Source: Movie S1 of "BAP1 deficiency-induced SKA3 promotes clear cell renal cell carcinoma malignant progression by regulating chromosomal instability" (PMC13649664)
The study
The authors change the level of SKA3, a part of the spindle and kinetochore-associated complex, in human kidney cancer cell lines, and test what this does to mitosis, chromosome segregation and tumour growth.

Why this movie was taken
It is the empty-vector (EV) control for live imaging of mitosis; two companion movies show cells expressing SKA3-GFP. Red is H2B-mCherry, a histone label that marks chromatin. Only the red channel appears in the frames seen, in a single panel. The lines named for live imaging are 769-P and 786-O; which one this is is not stated. Cells were kept at 37 °C and filmed on a lattice light-sheet microscope with a 40x water objective, one image every 5 min for up to 12 h. No clock is printed, and how much of the recording the clip covers is not stated. Scale bar 20 µm.

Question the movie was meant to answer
How do the chromosomes of a control cell behave over time through mitosis, and how long does each stage take?

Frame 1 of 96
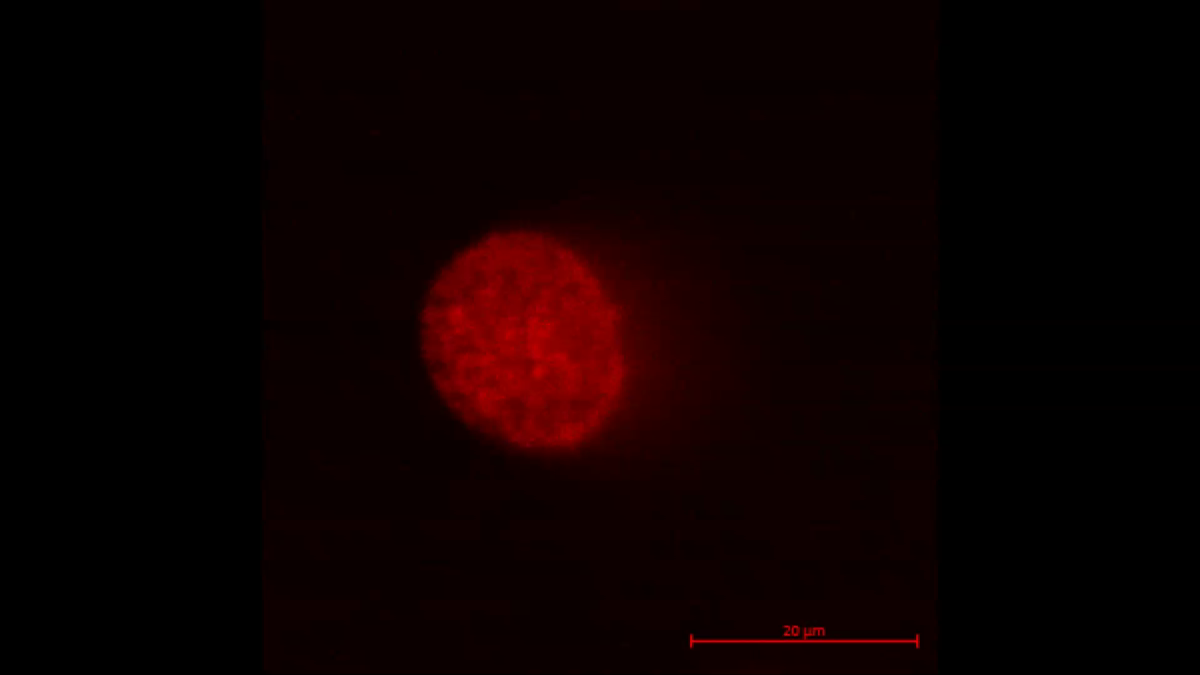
This kidney cancer cell is in interphase: its chromatin is decondensed and fills a nucleus about 18 by 20 µm. H2B-mCherry, built into nucleosomes, gives a fine-grained texture of denser and looser chromatin inside a smooth oval edge, with no threads or separate chromosomes, which suggests an intact nuclear envelope. The large size would fit a replicated G2 nucleus, but one histone image cannot establish DNA content, and flattening or aneuploidy could also enlarge it.

To divide, such a cell compacts its chromosomes, dismantles the envelope and lets spindle microtubules capture the kinetochores. From other work, SKA3 acts with SKA1 and SKA2 beside the Ndc80 complex, helping kinetochores hold on to microtubule ends as these grow and shrink. Stable attachment lets chromosomes align and the spindle checkpoint switch off, so that the anaphase-promoting complex can trigger sister separation.

This empty-vector cell should carry only its endogenous SKA3, so its timing is the baseline for the SKA3-GFP cells. Chromatin shape will have to report each stage, because spindle, kinetochores and cell membrane are unlabelled. At one image every 5 min, alignment and separation should be resolvable, but fast steps such as anaphase onset can be timed only to within about one interval.

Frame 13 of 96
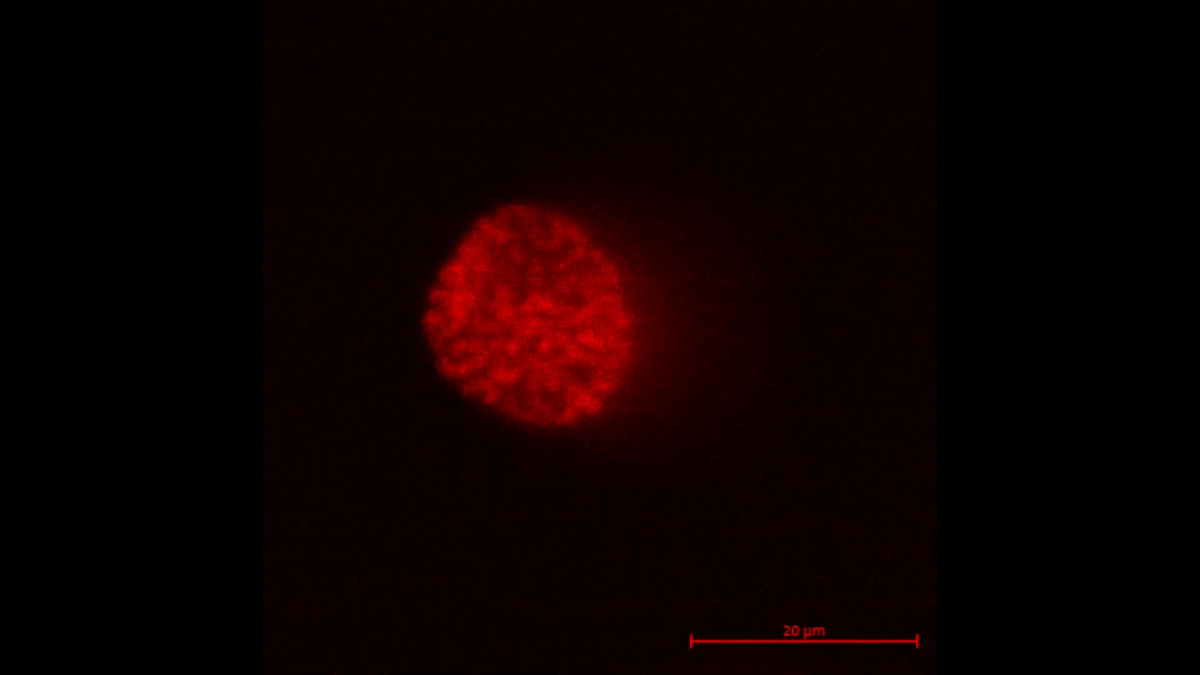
The cell has entered prophase and is condensing its chromosomes while still holding them inside the nucleus. The H2B-mCherry texture first becomes patchier, then resolves into thick, winding strands separated by darker gaps, and the rim turns slightly scalloped where condensed chromatin lies against it. The nucleus keeps nearly its starting size, so the envelope is probably still intact and the kinetochores not yet open to spindle microtubules.

In other cells, rising cyclin B-CDK1 activity drives this step: condensin II loops the chromatin inside the nucleus while topoisomerase II untangles it, making chromosomes compact enough to move without breaking. The brighter strands fit denser packing, though overall brightness also varies between images.

Entry into mitosis makes a late G2 state at the start more likely. The clip seems to hold each recorded image for several frames, so this change may span only about two acquisitions, roughly 10 min.

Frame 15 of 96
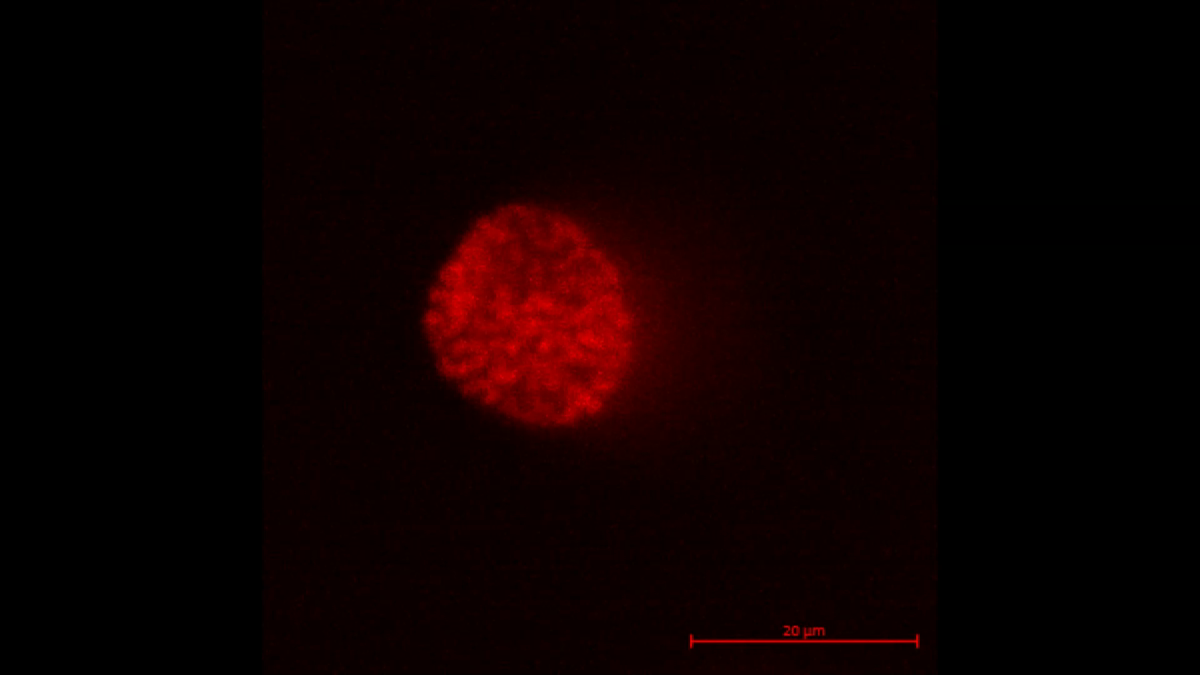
The cell is still in prophase, with condensing chromosomes confined to a nucleus of unchanged outline, and nothing in the chromatin has visibly moved. Every H2B-mCherry strand, gap and scallop along the rim stays in place, down to the finest grain. Living prophase chromatin would be expected to shift at least slightly over 5 min, so this is most likely the same acquisition held on screen, as suggested earlier, and the slight softening comes from playback.

The stillness therefore should not be read as a pause in prophase, and it adds no measurable time to this stage. It also leaves the nuclear envelope question where it was: the chromosomes remain spread across the full nuclear area, with no sign yet of the inward gathering or irregular outline that would suggest spindle microtubules have reached their kinetochores.

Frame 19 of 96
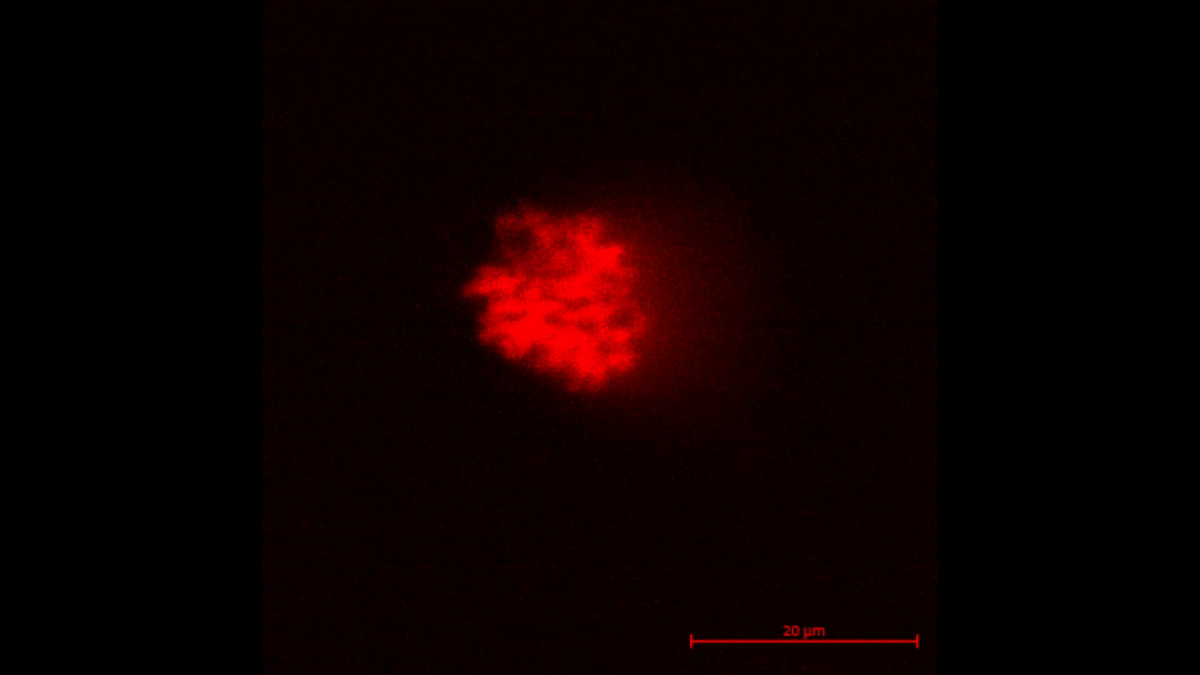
The cell has passed into prometaphase: its nuclear envelope has almost certainly broken down, and its chromosomes are gathering inward. The smooth nuclear edge is gone, H2B-mCherry now forms thick, merged bars with chromosome arms jutting from a ragged outline, and the mass spans about 16 µm at its widest. The chromosomes have withdrawn mainly from two adjacent sides of the former nucleus and hardly at all from the others. Cell rounding or a focus shift could add to the shrinkage, but would not explain the jagged edge.

In other cells, CDK1 and PLK1 loosen lamins and nuclear pores, exposing kinetochores to microtubules. Dynein at kinetochores can carry captured chromosomes toward a pole (PMC10206188), and an actomyosin shell around the former nucleus contracts just after breakdown and pushes peripheral chromosomes inward (PMC13258745). Either could be acting here. SKA levels at kinetochores rise after end-on attachment (PMC6927755), so most should come later.

No plate has formed, so the checkpoint is probably active. If images are held as suggested, breakdown fell somewhere within one 5 min interval; its own duration is not resolved. This image gives a starting point for timing alignment.

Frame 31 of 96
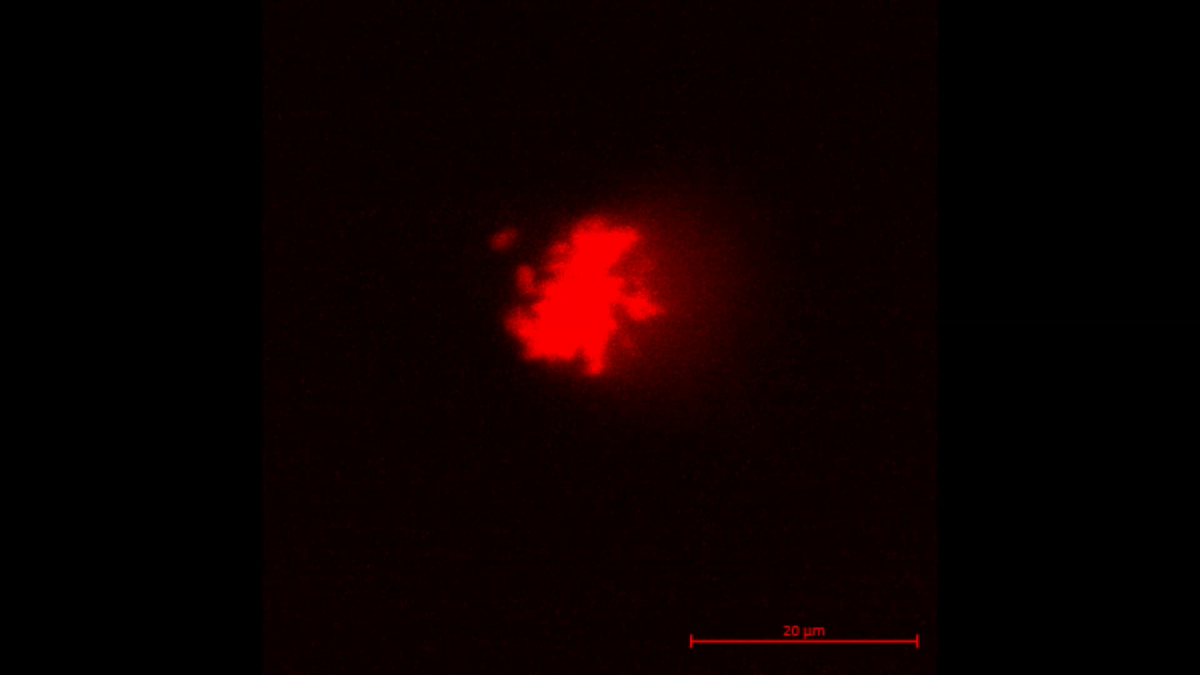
The cell is in late prometaphase, and its spindle is drawing most chromosomes into a rough metaphase plate. The H2B-mCherry mass first tightens into a wedge, leaving two small bodies outside, then narrows to an oblique band roughly 15 µm long and 7 µm across, so the spindle poles probably lie off its two broad faces.

Alignment is incomplete: one body remains about 5 µm from the mass on one face, another now sits close beside it, and chromatin juts out on the opposite face. The second may be one of the earlier pair moving in, but identity cannot be tracked across 5 min. The outer body is probably a whole chromosome near a pole, though a fragment is possible.

In other cells, CENP-E and chromokinesins help carry such chromosomes inward, Aurora B releases faulty attachments, and SKA stabilises end-on ones. Unattached kinetochores would keep the checkpoint active. This progress probably took about two acquisitions, or 10 min.

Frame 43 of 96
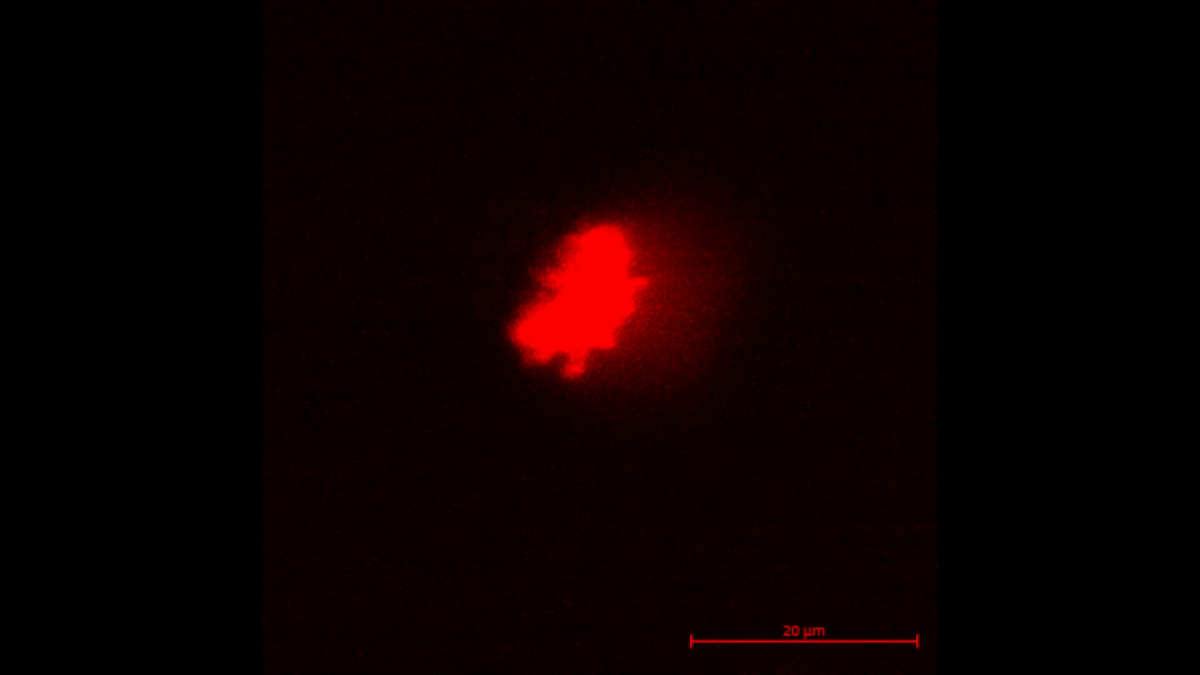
The cell has brought nearly all its chromosomes into one compact plate and is at or close to metaphase, with no sign of sister separation. The chromatin jutting from one face is absorbed first, along with the body beside the opposite face, as expected if kinetochore microtubules are balancing pulls toward both poles.

The outlying body becomes a faint spot still several micrometres from the plate, then disappears. It may have joined the plate or left the imaged depth, so full alignment is not proven.

The band remains about 14 µm long and 7–8 µm across, with new small projections, probably chromosome arms or late aligners being repositioned, although a tilted plate would also look thick. Any kinetochore still lacking stable attachment could keep the checkpoint active; SKA normally helps secure those attachments.

The repeated images fit a hold of about six frames each, putting this roughly 20 min after the first image without a clear nuclear boundary.

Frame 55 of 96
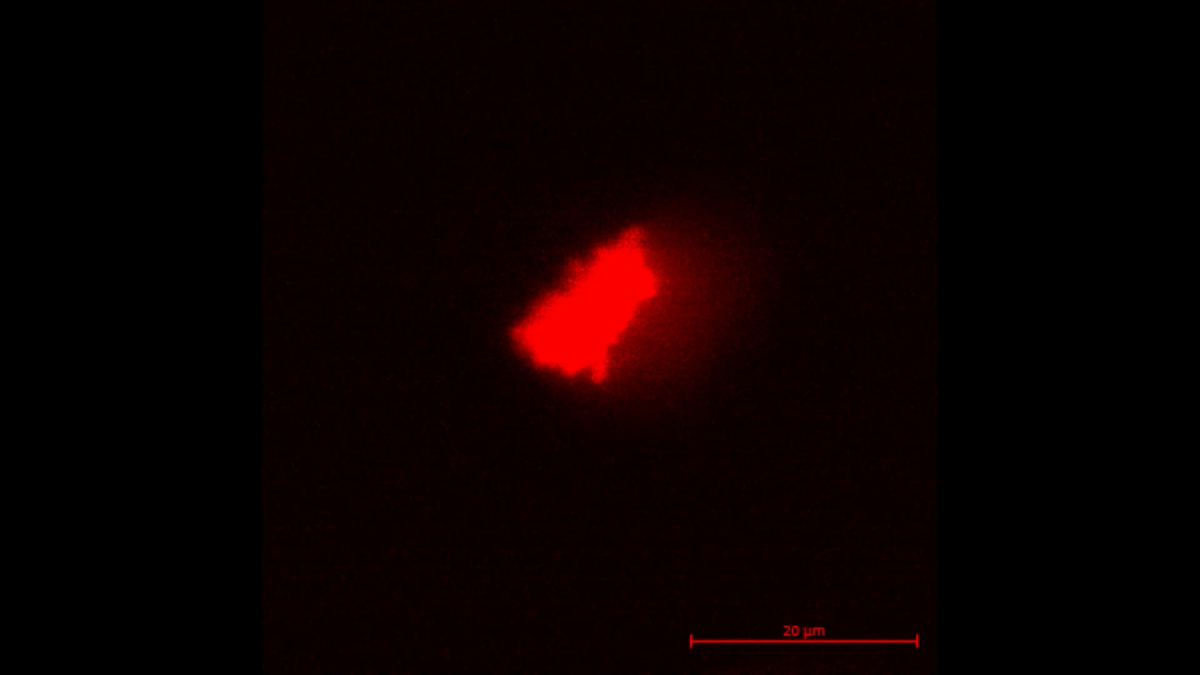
The cell is holding its chromosomes in metaphase, straightening the plate but not yet splitting sister chromatids. The projection on one broad face is drawn in first. Both faces then become straighter, and the H2B-mCherry band narrows to about 6 µm across while staying about 14 µm long. This fits late tidying, with paired kinetochores pulled toward opposite poles and arms folded into the plate, although a less tilted plate would also look thinner.

The band turns slightly one way, then back by roughly 10–15°. The spindle is probably rocking, which in other cells reflects dynein at the cortex pulling on astral microtubules.

A very faint spot, barely above background, lies about 3–4 µm off one face, then is lost. It could be the earlier outlying body at the edge of focus, so complete alignment remains unproven and a single unattached kinetochore could still sustain the checkpoint.

Anaphase has not begun about 30 min after the nuclear boundary was lost, two acquisitions further on.

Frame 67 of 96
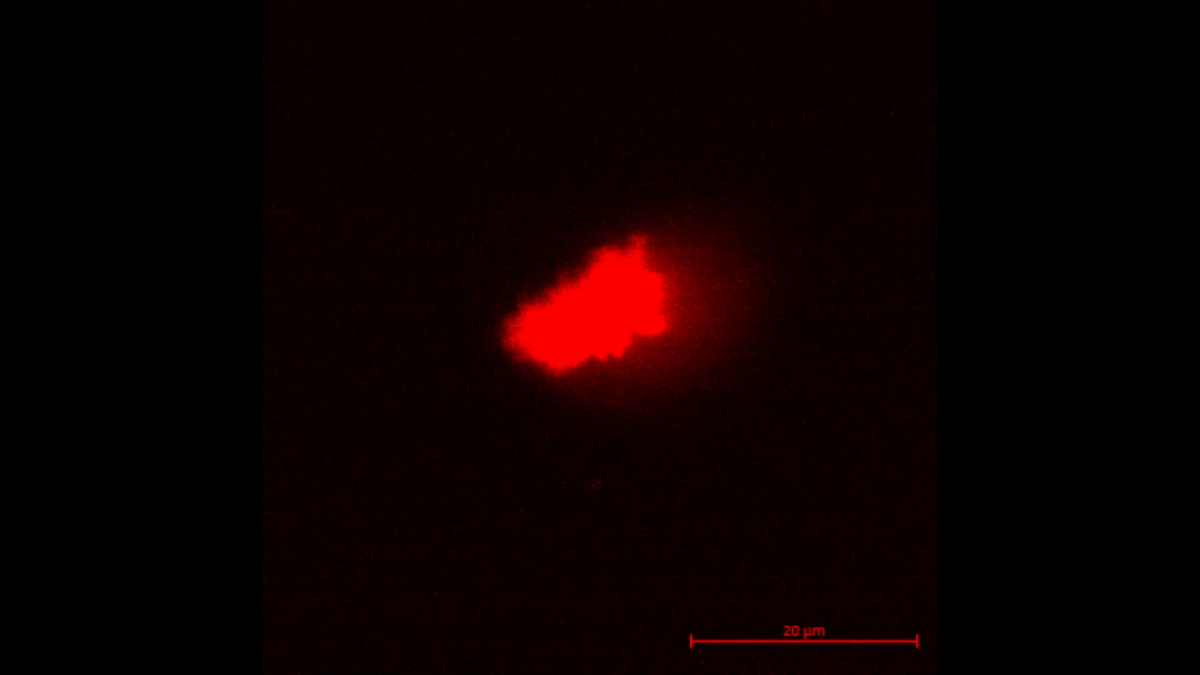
The cell is still in metaphase: its spindle is turning and its chromosomes shift within the plate, but sister chromatids have not visibly separated. The H2B-mCherry band rotates roughly 20° in the same direction over both intervals, probably because the unlabelled spindle is turning as cortical dynein pulls on astral microtubules.

The plate stays about 14–15 µm long but loses its straight faces. Projections appear and then change, and one end broadens to 8–9 µm. Kinetochore oscillations, loose chromosome arms or a tilting plate could each do this. Anaphase is unlikely because no two parallel masses have formed, although the saturated signal could hide a very narrow gap.

A tiny, very faint spot appears about 10 µm off one face. It may be a stray chromosome or fragment, but debris is equally possible.

Anaphase is still not evident about 40 min after the nuclear boundary was lost. The checkpoint is probably still active, though chromatin shape alone cannot show this.

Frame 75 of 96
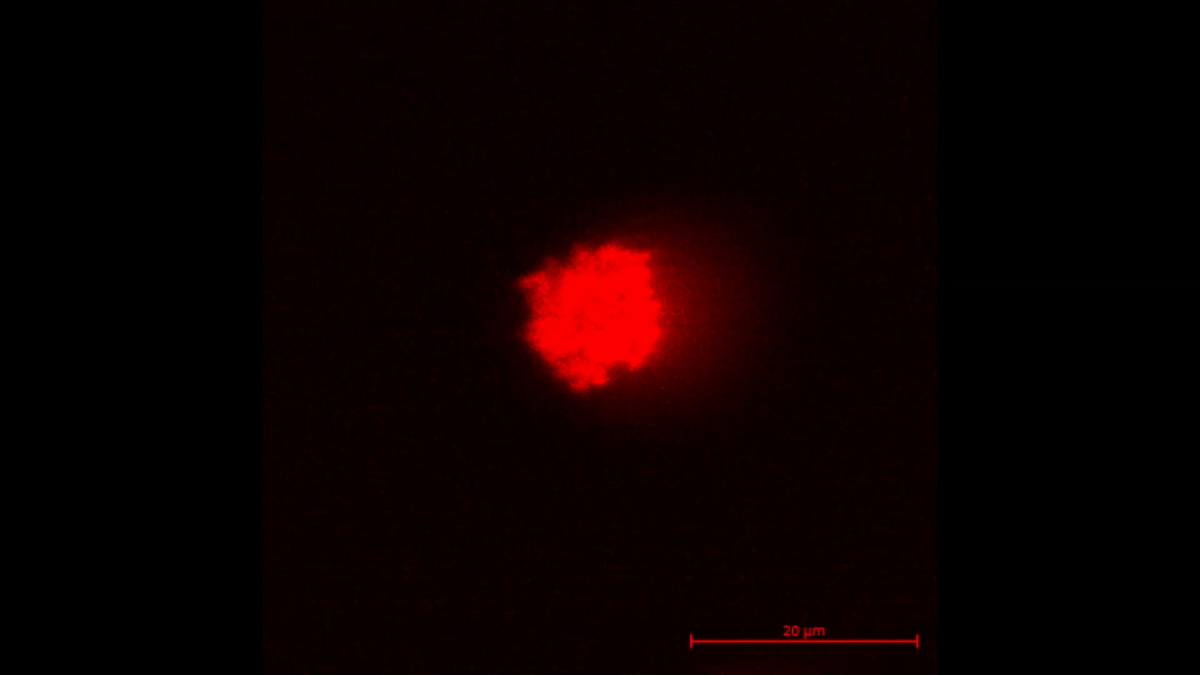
The cell's spindle has most likely tipped, turning the metaphase plate from roughly edge-on to nearly face-on. Over what is probably one 5 min acquisition, the H2B-mCherry band becomes a rounded disc about 12–13 µm across, with chromosome arms around its ragged rim. Dimmer gaps now show inside it, as expected if the view passes through less chromatin along the spindle axis. The plate's earlier broadening was probably the start of this tilt. In other cells, dynein at the cortex can turn the spindle this way by pulling on astral microtubules.

Face-on, sister sets separating along the viewing axis would overlap, so early anaphase can no longer be excluded. Loss of plate order or sister cohesion is another possibility, but the mass stays compact with no scattered chromosomes, making it less likely.

The distant faint spot has disappeared, leaving its identity unresolved. About 45 min after the nuclear boundary was lost, sister separation has still not been shown.

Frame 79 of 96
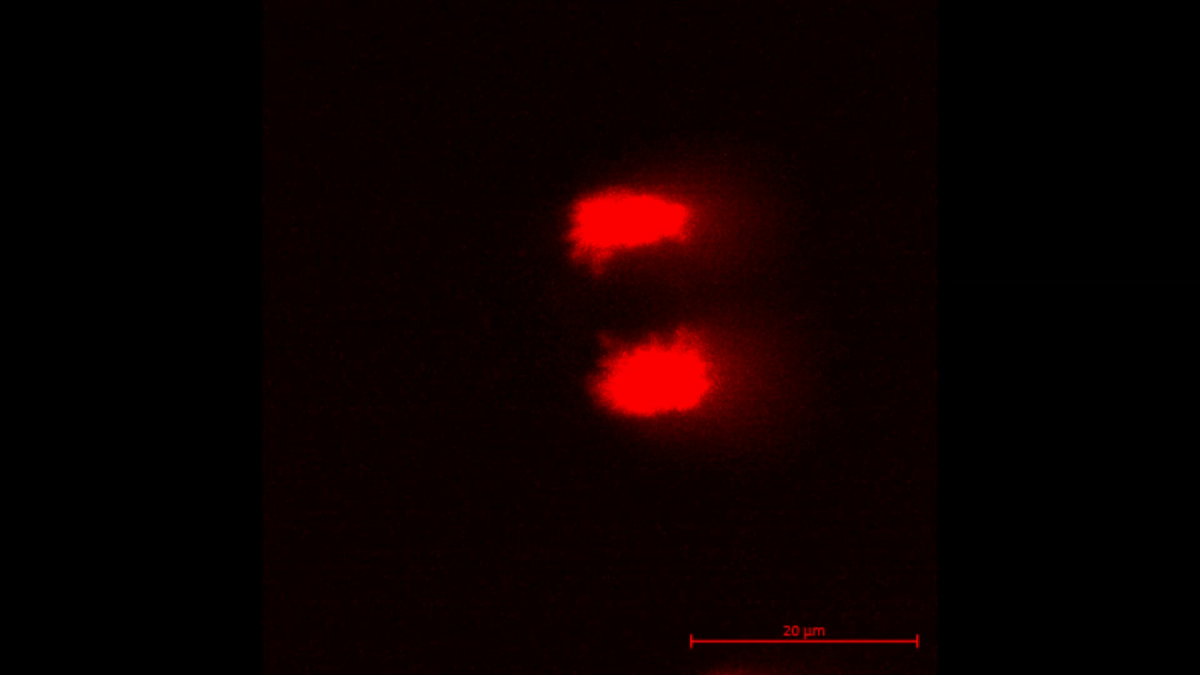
The cell has gone through anaphase onset and is now in mid-to-late anaphase, its sister chromatids pulled into two sets. The H2B-mCherry disc is replaced by two similar masses, each about 10–11 µm wide and 14 µm apart centre to centre. Short projections on their facing sides are probably chromosome arms trailing behind kinetochores that lead toward the poles.

In other cells, checkpoint silencing lets APC/C-Cdc20 destroy securin and cyclin B, freeing separase to cut cohesin. Shrinking kinetochore microtubules and spindle elongation then move the sets apart; both probably contribute here.

The division axis now lies largely in the image plane, so if the disc was a face-on plate, the spindle swung back within this interval.

No lagging chromosome or bridge is visible in the dark gap, although the outlying body's fate remains unknown. Separation became visible 45–50 min after the nuclear boundary was lost; an onset hidden in the disc could be slightly earlier.

